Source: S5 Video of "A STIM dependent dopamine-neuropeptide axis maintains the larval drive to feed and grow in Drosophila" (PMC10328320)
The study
The authors ask which neurons and signals control feeding and growth in Drosophila melanogaster larvae. They use mutants, cell-specific RNAi, feeding assays and live imaging of larval brains, with a focus on the calcium sensor protein STIM and on dopamine neurons.

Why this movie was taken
It is one of the recordings used to count mouth hook contractions, a measure of feeding. The larvae are THD'>dsTH, aged 82-86 h after egg laying: the THD'GAL4 driver, which marks a subset of dopamine neurons in the brain, expresses RNAi against tyrosine hydroxylase, a key enzyme for making dopamine. S6 and S7 Videos show the controls (driver alone, RNAi alone). For this assay 1-3 larvae were placed in a drop of 2% yeast solution in a petri dish and filmed for 30 s under a stereo microscope; contractions were counted by eye. Single view, no fluorescent marker. Scale bar 2.0 mm. No clock is printed and the frame interval is not stated.

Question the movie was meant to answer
How often do larvae with this knockdown contract their mouth hooks, compared with control larvae?

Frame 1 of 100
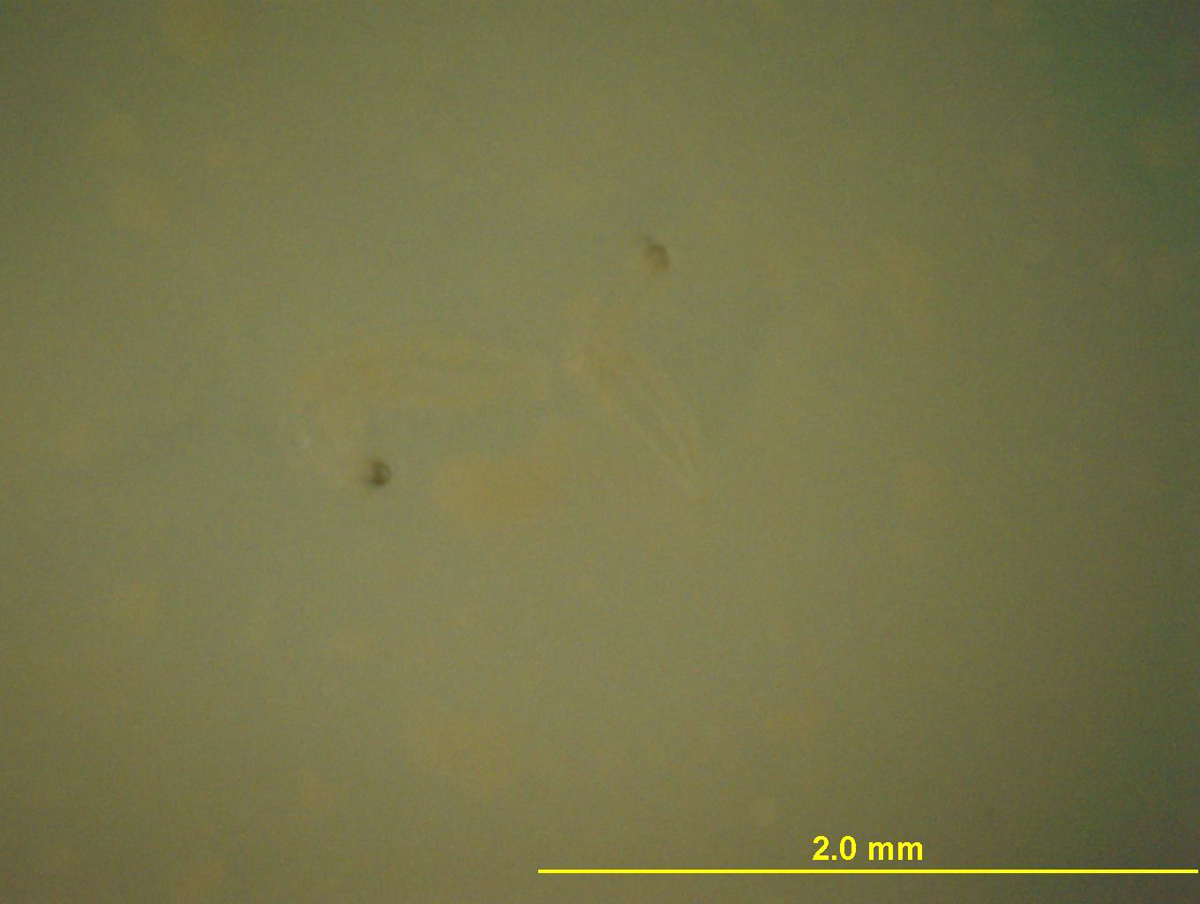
Two Drosophila larvae lie in dilute yeast, and the system under test is the motor circuit that lets them eat. A larva feeds by rhythmically extending and retracting its mouth hooks, the hardened tips of the cephalopharyngeal skeleton, while pharyngeal muscles pump food inward. Motor neurons in the subesophageal zone drive mouth hook, head-tilting and pumping muscles through separate nerves (PMC4529123). Whether dopamine tunes this rhythm is debated: dopamine neurons can raise feeding after a food odour (PMC6076267), yet lowering dopamine in mature larvae left feeding unchanged in one study, whereas loss during embryogenesis miswired the serotonin feeding circuit (PMC3364880). Here, RNAi against tyrosine hydroxylase should limit dopamine synthesis in the THD' neurons without targeting the muscles or mouthparts, so a changed contraction rate would point to the neural drive, either acting now or earlier in development.

Both animals are bent along their length, so their body-wall muscles are holding a curve, perhaps mid-turn. Each nearly transparent body ends in one dark spot, most likely the sclerotized mouthparts; the pale paired lines in the larva with the straighter rear half are probably its dorsal tracheal trunks, converging toward the tail. Against the scale bar each contracted larva measures only about 1 mm, very small for 82-86 h. Poor growth would fit, but the RNAi-alone control is itself only about 1.5 mm, so the size cannot be put down to the knockdown. One frame cannot show whether the hooks are beating.

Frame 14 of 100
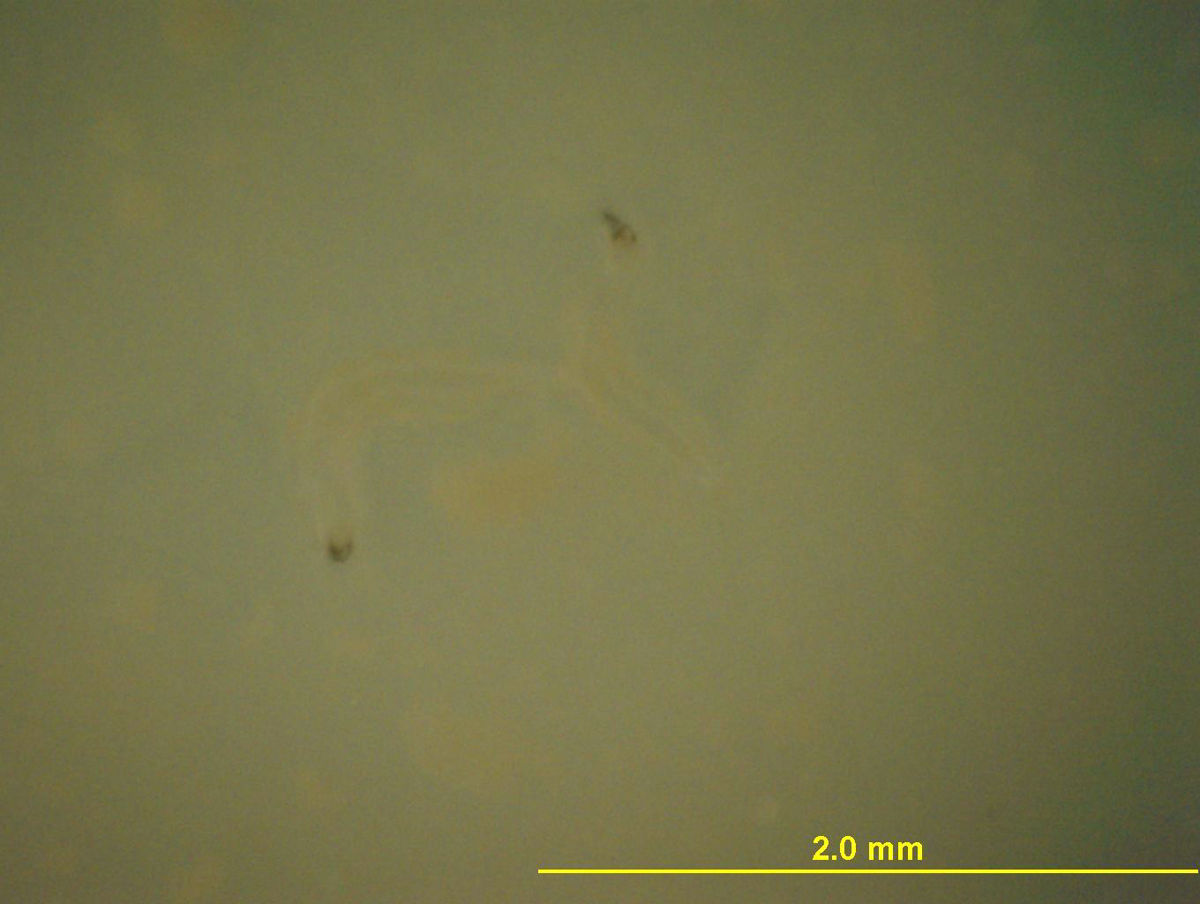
The feeding motor circuit is active in both knockdown larvae, so reducing tyrosine hydroxylase in THD' neurons has not abolished mouthpart movement. In the larva with the tightly hooked body, the dark sclerites alternate between compact and drawn out along the head axis, longest at about frames 4 and 10-11 and compact at 6-8 and 13-14. That is expected when muscles protract the hooks in front of the cephalopharyngeal skeleton and pull them back. Its neighbour first flicks its head sideways by about 0.15 mm and returns within roughly six frames; its mouthparts shorten as it does so, then reach forward and stay extended to the end. Head tilt could add to these shape changes, but their repetition, and the paired arms now resolved, strengthen the mouthpart identification.

The first larva also swings its head outward by about 0.25 mm and lengthens its front segments while its rear stays nearly in place. Body-wall muscles are therefore reorienting the head, probably to sample fresh yeast, rather than driving a crawl. The strokes show a working rhythm, but not whether food is swallowed.

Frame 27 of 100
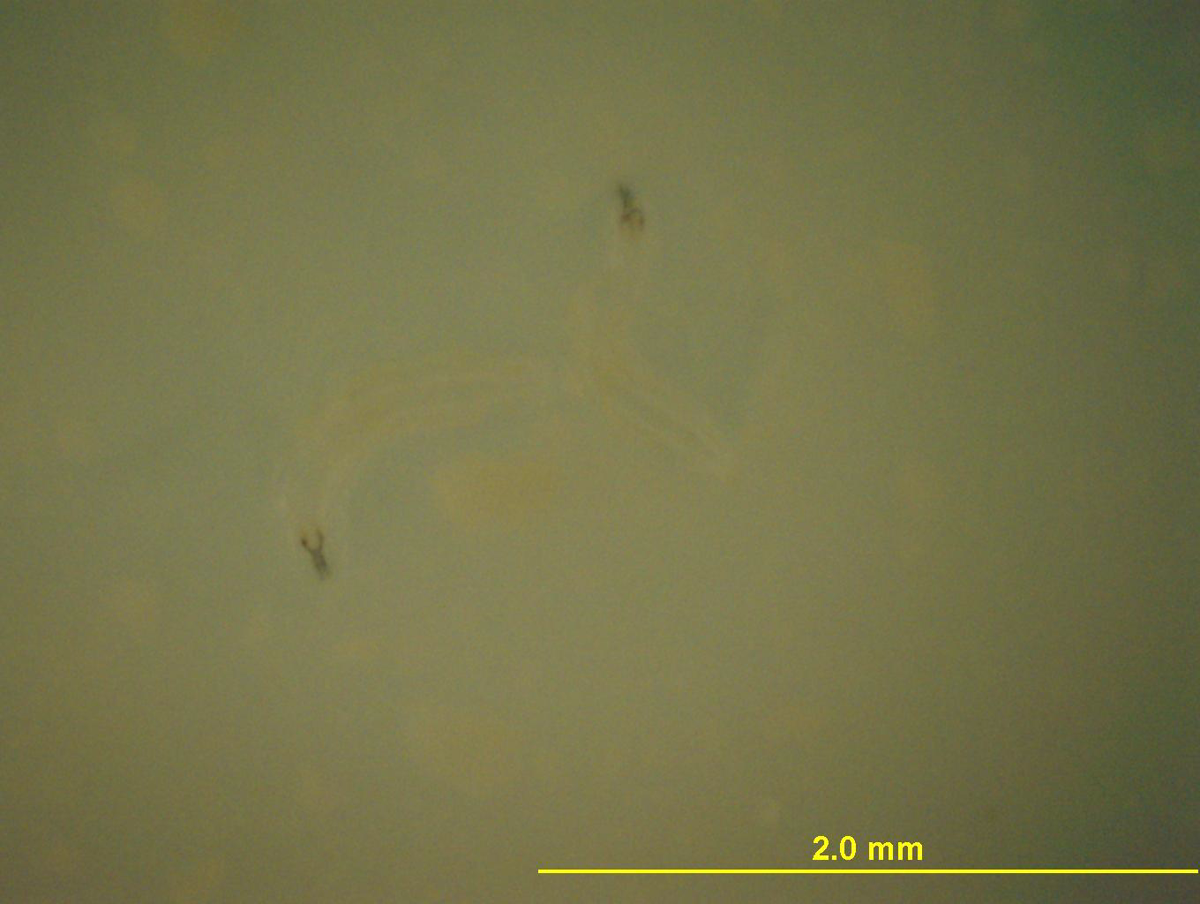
The feeding rhythm continues in the more sharply bent larva. Its dark skeleton looks longer at frame 16, longer and faint at 18-19, compact again at about 20-22, then drawn out into a Y. The fork is probably the paired pharyngeal arms facing the body, and the stem the hooks and H-shaped sclerite in front. This skeleton is hard, so it probably does not stretch. Muscles more likely swing the hooks at their joint or pitch the whole head, and the blurred stem suggests tipping out of focus. At the end the skeleton shifts back about 0.06 mm with the stem still visible, so the head retracts as a unit.

The neighbour's mouthparts stay long and its head only sways, so no clear stroke is seen there. If 100 frames cover the 30 s, visible cycles last roughly 2 s, with the stem emerging gradually over several frames. The two control larvae also cycle about every six to seven frames while feeding, so this pace alone does not show slowed feeding.

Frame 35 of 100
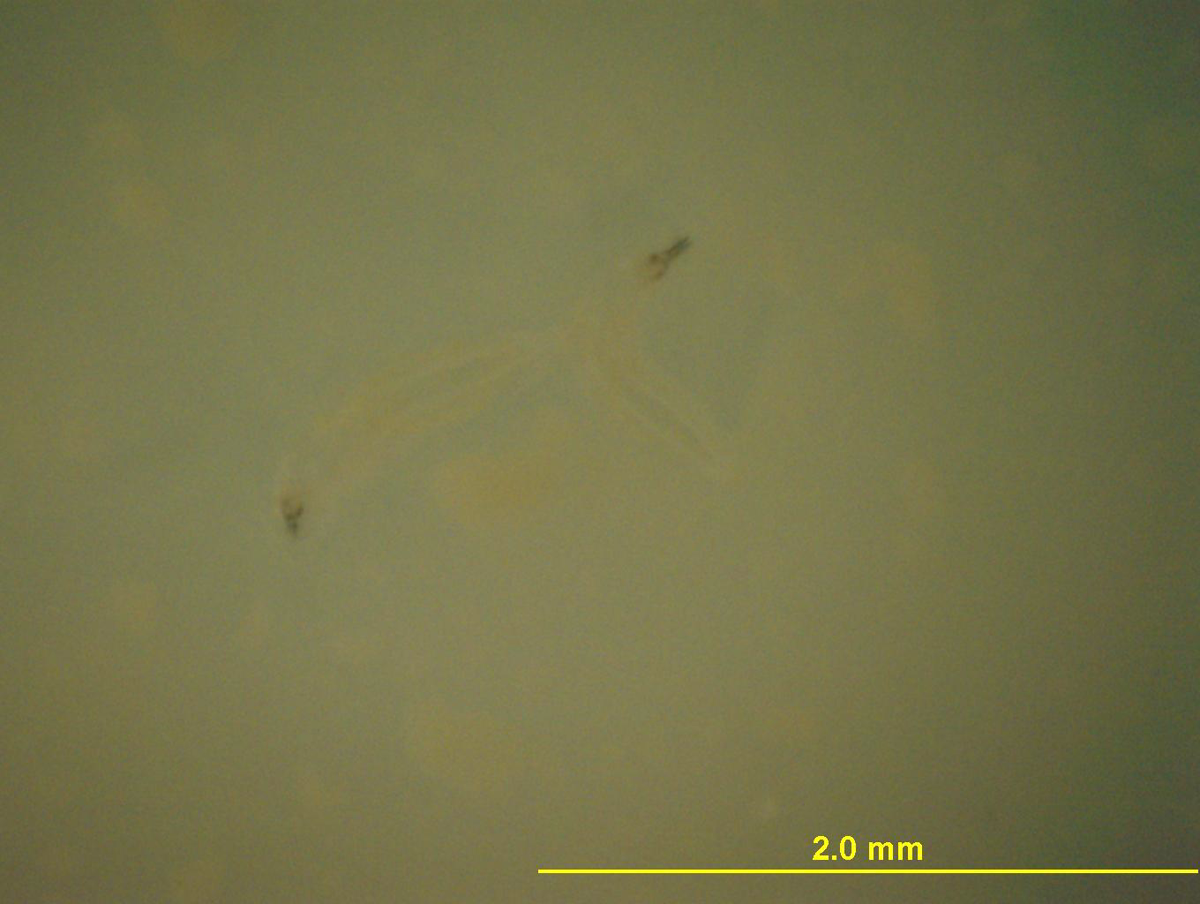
Both larvae are now redirecting their heads, with only one probable feeding stroke visible. The neighbour makes a head sweep: after a slight tilt its head turns about 70 degrees in all, most of it steadily from frame 31 to 35, while its tail stays nearly in place. Body-wall muscles on the inner side probably contract harder than those opposite, bending the front segments. In other larval studies, such sweeps serve to sample the surroundings. Its skeleton stays long, ending in what look like paired hooks, so the turn itself need not include a hook contraction.

The more sharply bent larva draws its head back about 0.13 mm and partly opens its body curve. Its forked skeleton stays long through about frame 32, then looks shorter by frames 34-35, as expected if muscles flex the hooks or pitch the head during retraction. Knockdown has thus left reorientation working too, and sweeps like these could occupy time otherwise available for steady feeding.

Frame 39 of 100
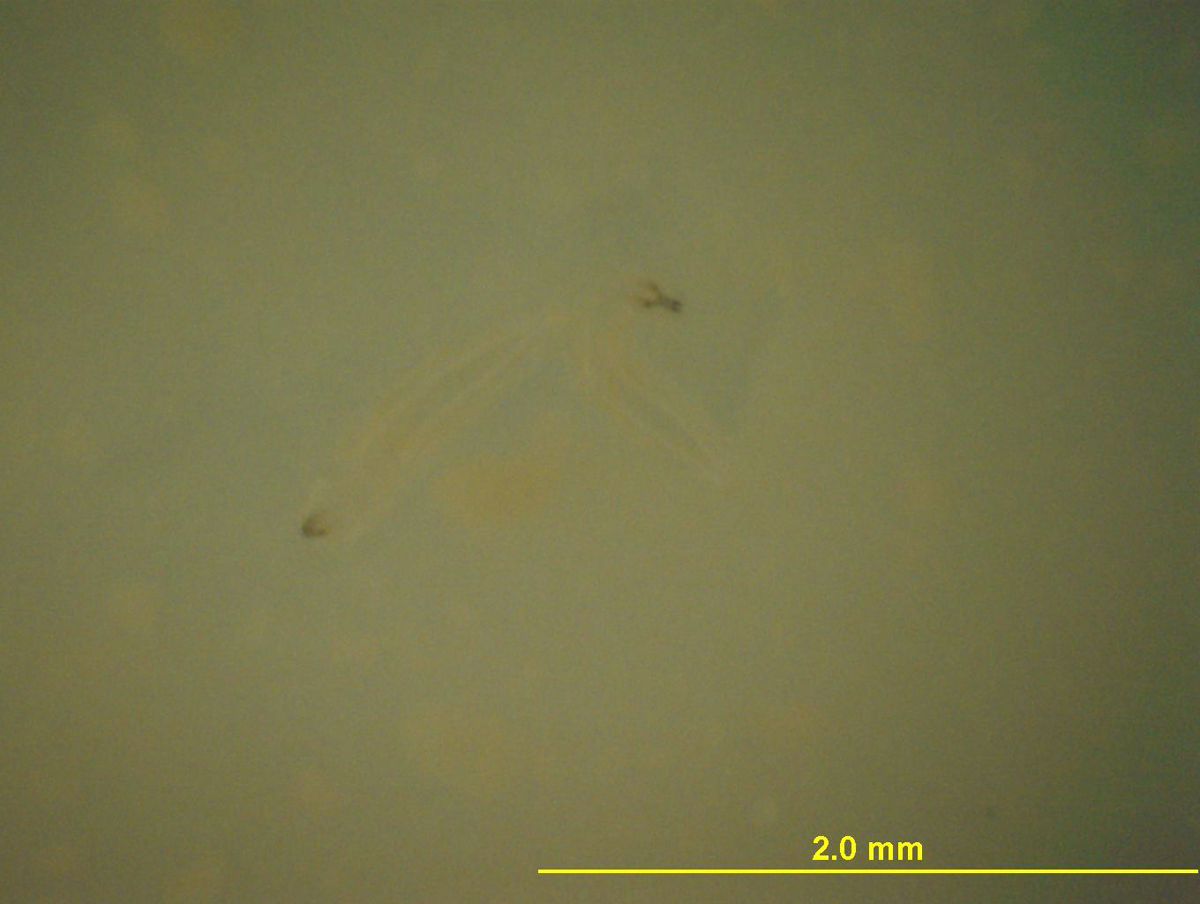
Both larvae are steering their heads in opposite ways, one bending and one unbending, and at most one half of a feeding stroke is visible. In the neighbour, the skeleton rotates about 60 degrees over several frames, toward the side where its tail lies, while the tail stays nearly in place. The body is therefore bending more deeply, probably through stronger contraction of the inner body-wall muscles. The skeleton keeps its length and its paired rear arms become clearer, so it swings with the head and gives no sign of a hook stroke.

The more sharply bent larva straightens instead: its head comes back into line with the trunk as its skeleton goes from a forked shape to a compact one. That shortening is steady and does not reverse, so it could be one hook retraction, but a pitching head would foreshorten the skeleton in the same way. I would count it as ambiguous. Such slow postural shifts need axial body-wall muscles, whose control the knockdown has evidently left usable.

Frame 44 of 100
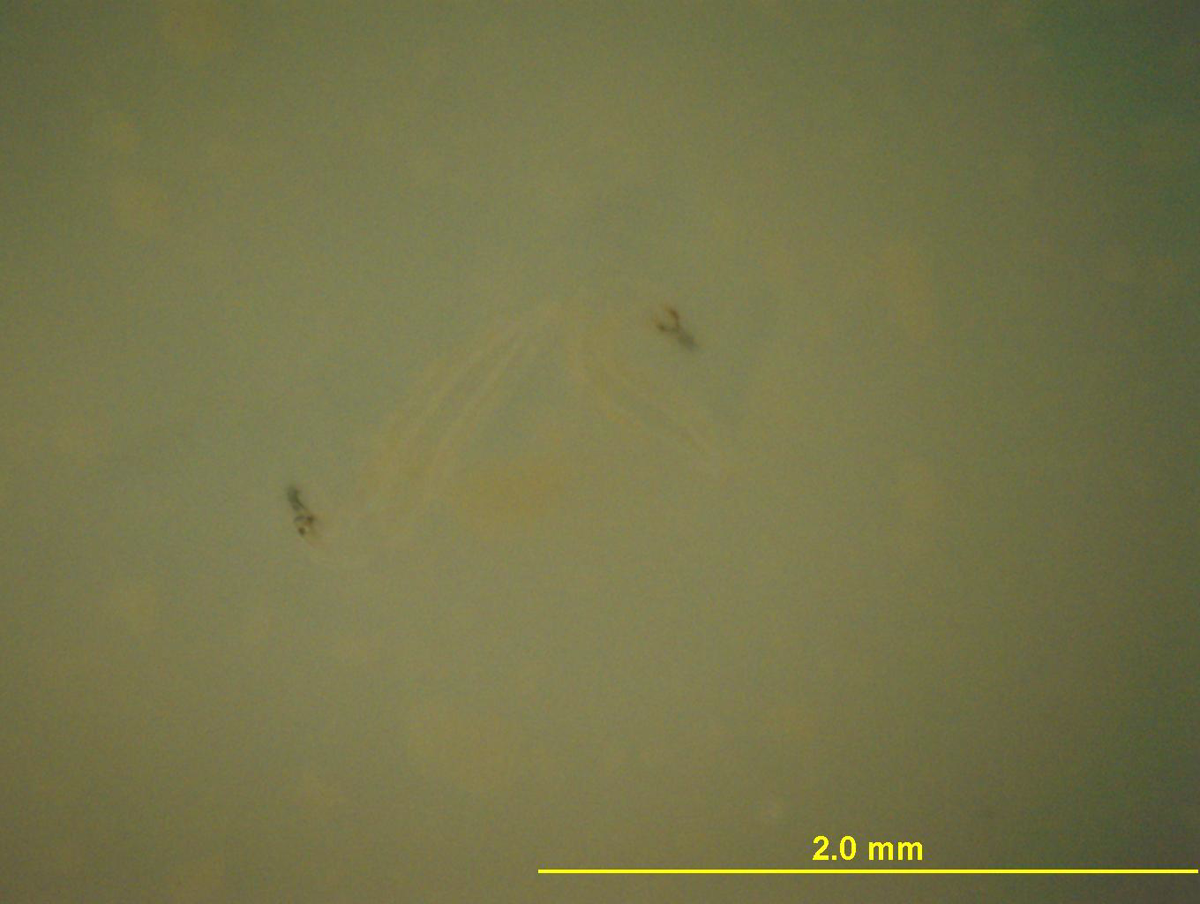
Both larvae are now bending their heads, and the more sharply bent one may also be completing the half-stroke I left open. Its skeleton, compact at frame 39, lengthens along its axis from under 0.1 to about 0.13 mm by frame 42 and 0.16 mm by frame 44, with separate dark pieces becoming visible. Protraction of the hooks would explain this, and so would a pitched head levelling out and showing a rigid skeleton side-on. The head also swings through roughly 55 degrees from frame 40 to 44, carrying it past the trunk axis and over to the opposite side from its earlier bend, while the tail end holds nearly still. I would therefore call this a probable cycle, not a countable contraction.

The neighbour continues its slower sweep: its forked skeleton turns about 30 degrees further toward its own tail with little change in length, so no stroke is evident. Reversing bend direction this quickly requires the first larva's body-wall motor circuits to switch sides, probably during local searching, and that ability persists in the knockdown.

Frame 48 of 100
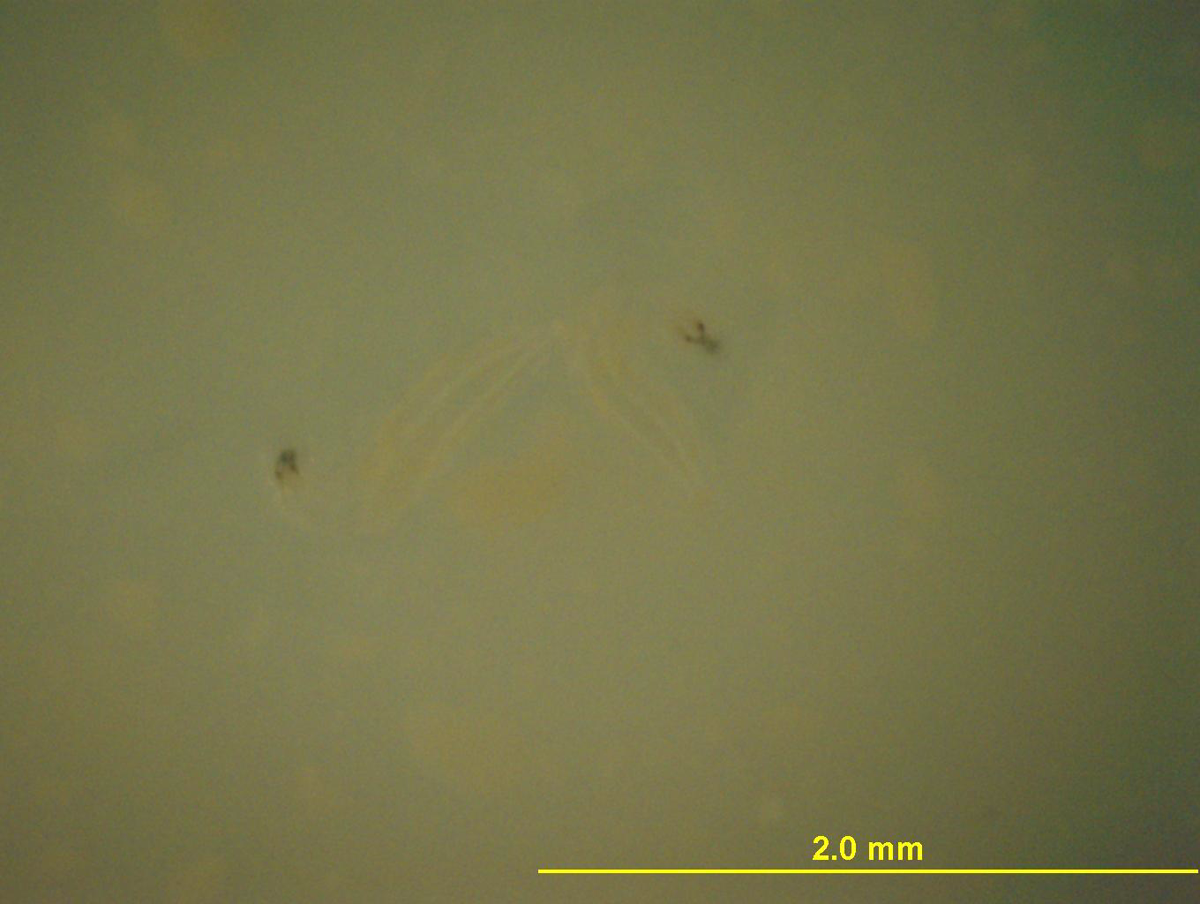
The feeding apparatus seems to be moving in both larvae, and the neighbour gives its clearest candidate stroke in some time. Its forked skeleton shortens from about 0.17 to 0.12 mm by frame 46, then partly lengthens again by frame 48. That is the order expected if the hooks are pulled back and begin to protract. Its sweep toward the tail has stalled, so yaw alone is an unlikely cause, but a nod of the head could look the same. Its rear end shifts about 0.1 mm, so the trunk is also adjusting.

The more sharply bent larva reaches forward: its head advances about 0.15 mm while its skeleton goes from long and segmented to compact, mainly after frame 45. Retraction of the whole head cannot explain shortening during an advance, so its muscles probably flex the hooks or pitch the head. Its next protraction is not yet visible, so I would count only a half-stroke.

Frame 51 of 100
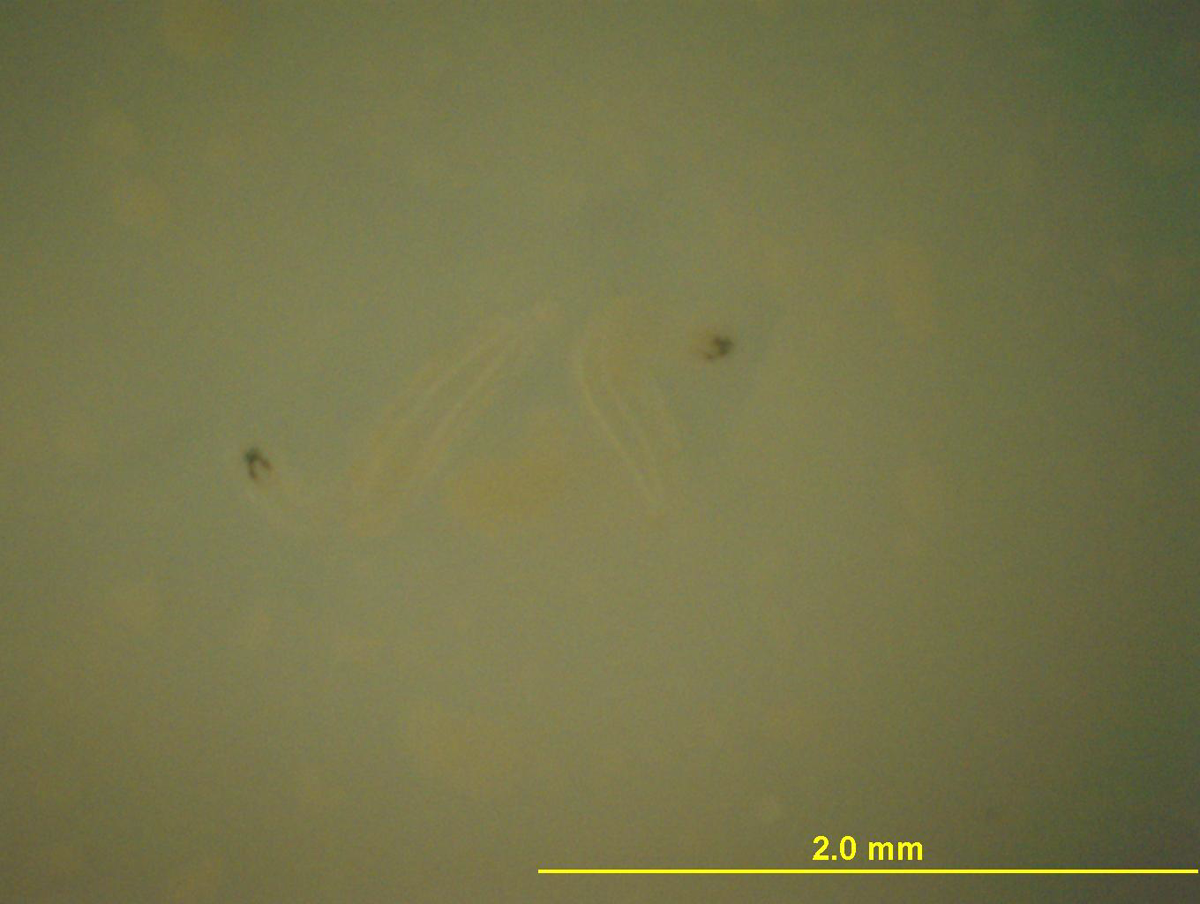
The rhythm generator keeps driving the mouthparts of both knockdown larvae, but only the neighbour closes a candidate stroke cleanly. The neighbour's skeleton, partly extended at frame 48, blurs and turns at frame 49 and is compact at frames 50-51, about 0.10 mm, which would be the retraction following its earlier candidate stroke. Its tail swings about 0.15 mm away from the head, so the trunk muscles are opening its body curve. That movement could also pitch the head and foreshorten the skeleton, so its stroke remains uncertain.

In the first larva, the compact skeleton lengthens only slightly at frame 49, from about 0.10 to 0.12 mm, is short again at frame 50, and shows its fork again at frame 51 without growing longer. A small protraction followed by retraction of the hooks fits that order, while the head keeps advancing by about 0.1 mm in total. A change this small could equally be the head rocking as it reaches, so I would count at most a partial stroke here.

